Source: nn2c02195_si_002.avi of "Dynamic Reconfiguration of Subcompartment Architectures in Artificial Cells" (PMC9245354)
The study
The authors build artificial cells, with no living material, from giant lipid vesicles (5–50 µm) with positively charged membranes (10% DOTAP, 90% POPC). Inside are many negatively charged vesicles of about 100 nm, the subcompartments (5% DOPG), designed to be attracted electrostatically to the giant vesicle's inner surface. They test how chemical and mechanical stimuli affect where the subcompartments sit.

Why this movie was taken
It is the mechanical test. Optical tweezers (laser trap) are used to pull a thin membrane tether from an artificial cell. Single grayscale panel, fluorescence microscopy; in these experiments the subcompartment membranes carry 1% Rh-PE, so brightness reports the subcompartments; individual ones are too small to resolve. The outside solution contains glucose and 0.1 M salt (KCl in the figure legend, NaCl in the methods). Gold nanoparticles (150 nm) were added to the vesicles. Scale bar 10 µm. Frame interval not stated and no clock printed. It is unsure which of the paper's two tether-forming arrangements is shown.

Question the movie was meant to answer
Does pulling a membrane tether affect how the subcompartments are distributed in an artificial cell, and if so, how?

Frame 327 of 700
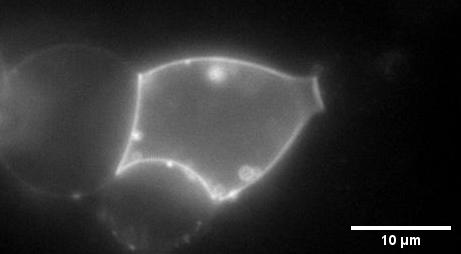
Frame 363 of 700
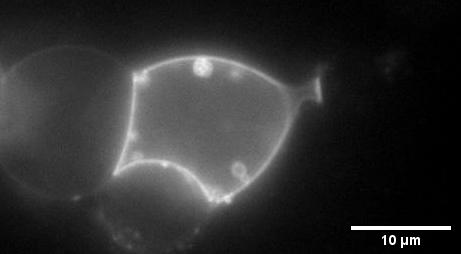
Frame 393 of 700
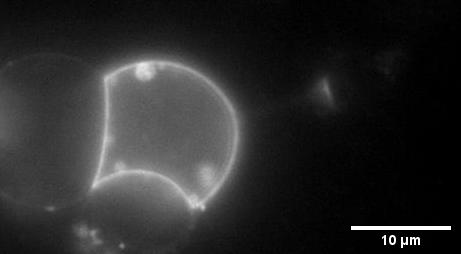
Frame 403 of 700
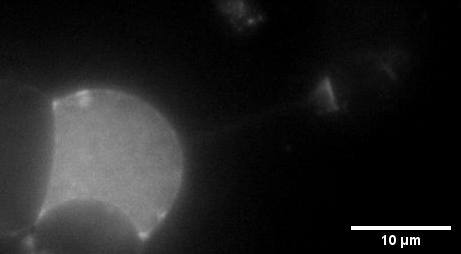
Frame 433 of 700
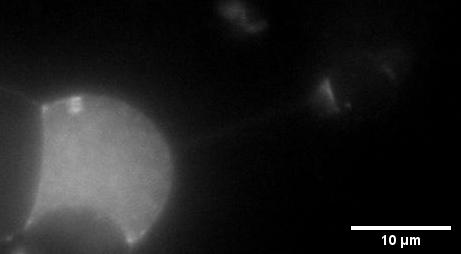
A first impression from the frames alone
Release is delayed, abrupt and cell-wide: neck collapse and a short tether leave the bound layer in place, and fast extension precedes its loss. Seen: after the neck collapses (by frame 379) the cell carries a tether of about 8 µm with a bright rim until frame 393. At 399 the rim is fading and the lumen brightening, and by 403 the rim is gone apart from a few corners. Further extension to about 17 µm has no visible extra effect and nothing returns by frame 699. Inference: this looks like a threshold or a single triggering event, such as a transient leak, local laser heating of gold or a peak in tension on fast pulling. A response graded with tether length or with base curvature would look different.

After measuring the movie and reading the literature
Inner vesicle layer detaches suddenly as tether lengthens
In the one artificial cell filmed, the layer of tiny vesicles lining its wall stayed put while a pulled membrane thread was up to about 9.5 micrometres long, then came off all measured parts of the wall together as the thread grew from about 11 to 16 micrometres; the source paper already plots this step for this cell.

The cause cannot be tested here: there is one pulled cell, no force or leak reading, and no unpulled or gold-free control. What can be tested is the sequence of events, and it holds.

The artificial cell's inner wall is lined with fluorescent subcompartments. It is pulled away from a small detached piece until a thin tether joins them. With the tether at 6.1-6.7 µm (frames 365-371) and then 9.3-9.5 µm (373-393), the wall/lumen ratio stays at 1.55-1.59. Between frames 395 and 403, as the tether goes from 11.3 to 16.0 µm, it falls from 1.61 to 0.70; 84% of the fall is done at 13.6 µm. Both contacts and both free edges fade together, and the sector at the tether is not first. The lumen brightens by over half, slightly later. Nothing returns by frame 699. Focus steps move the ratio by about 0.1 at most, against 0.95 here.

Some results complicate this. The ratio was climbing before the neck formed and drifts down slightly afterwards. Corners stay bright. The second cell, in Figure 5b,c, shows intermediate profiles after pulling, so abruptness is established in one cell only.

The suggestion that fast extension triggers release is weakened: jumps of 3.8 and 2.6 µm earlier shed nothing, and the fastest step of the second pull followed most of the loss. Those earlier jumps may be cuts.

For mechanism, the paper's populations lose half their layer at 59 mM KCl, so a cell in 0.1 M salt was probably only just holding its layer. Rising tension, or a brief leak of that salt, could tip it over. No shrinkage is seen, which counts against the bursting reported for laser-porated fluid vesicles, and the paper reports release by external salt without detected influx, so a leak is not required. The paper's idea of charged lipid drawn into the tether looks small on area grounds, about 1% with an assumed tube radius. All of this is inference.

The finding is already published. Figure 5d is this cell, and Figure 5e plots the ratio against tether length as a step between 8.7 and 13 µm; the text calls it irreversible. What is left is frame-level timing, synchrony, and a mild tension, in this cell, with the word 'gradual'. An outside leak dye, slow and fast pulls to equal length, and pulls without gold would separate the causes.

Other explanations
Charged lipid drawn into the tether (the paper's preferred idea), about 10%. For: subcompartments seen in tethers. Against: an assumed 50-100 nm radius tube of 13.5 µm holds about 0.7-1.4% of cell area; no decline from 6 to 9.5 µm. The graded profiles in Fig. 5c for the other cell do favour it somewhat.
Laser-heated gold or a pore made by it, about 15%. For: gold and laser used; such heating (PMC5951844) and particle-laser poration (PMC10440727) are published. Against: fluid EPC vesicles there shrink to 0.89 of their radius, not seen here. Trap and gold positions are not visible.
Elapsed time or illumination, about 10%. Against: over frames 39-363 the ratio rises rather than falls. Not excluded: no unpulled layered control cell.
Fast pulling alone: weakened, not excluded. The largest steps before the event shed nothing, and the 2.4 µm step at 401-403 follows 84% of the loss, but the earlier jumps may be cuts. It would act through (a) or (b).
Focus or bleaching as the whole effect: under 2% (see observation).

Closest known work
Nearest, opened: PMC9245354 (the source): same cell, same step, same irreversibility. Left as new: only the frame-level timing, the synchrony of contacts and free edges, and the absence of release at larger earlier steps, all in 1 cell.
PMC5951844 (opened in passages): vesicle networks and tethers with optical tweezers, gold heating above 100 °C; no inner-layer release in passages read.
PMC10440727 (opened in passages): laser on an absorbing particle porates giant vesicles over seconds; fluid vesicles shrink; no tether or bound layer.
PMC13108542 (opened in passages): Mg2+-controlled subcompartment layers, cites the source; no mechanical trigger in searched passages.
PMC10636718, PMC13520013 (listing only): chemically driven relocalisation or release.

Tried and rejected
A threshold segmentation merged neighbouring vesicles and was replaced by ray profiles. A check's circle fit fails at frames 315-371 and around 585-621, so lengths come from a check and radius from the outlier-resistant fit in a check. A search for spread from the tether base found none. A search for shrinkage as a sign of bursting found none. A claim that abruptness is general was dropped after Fig. 5c.

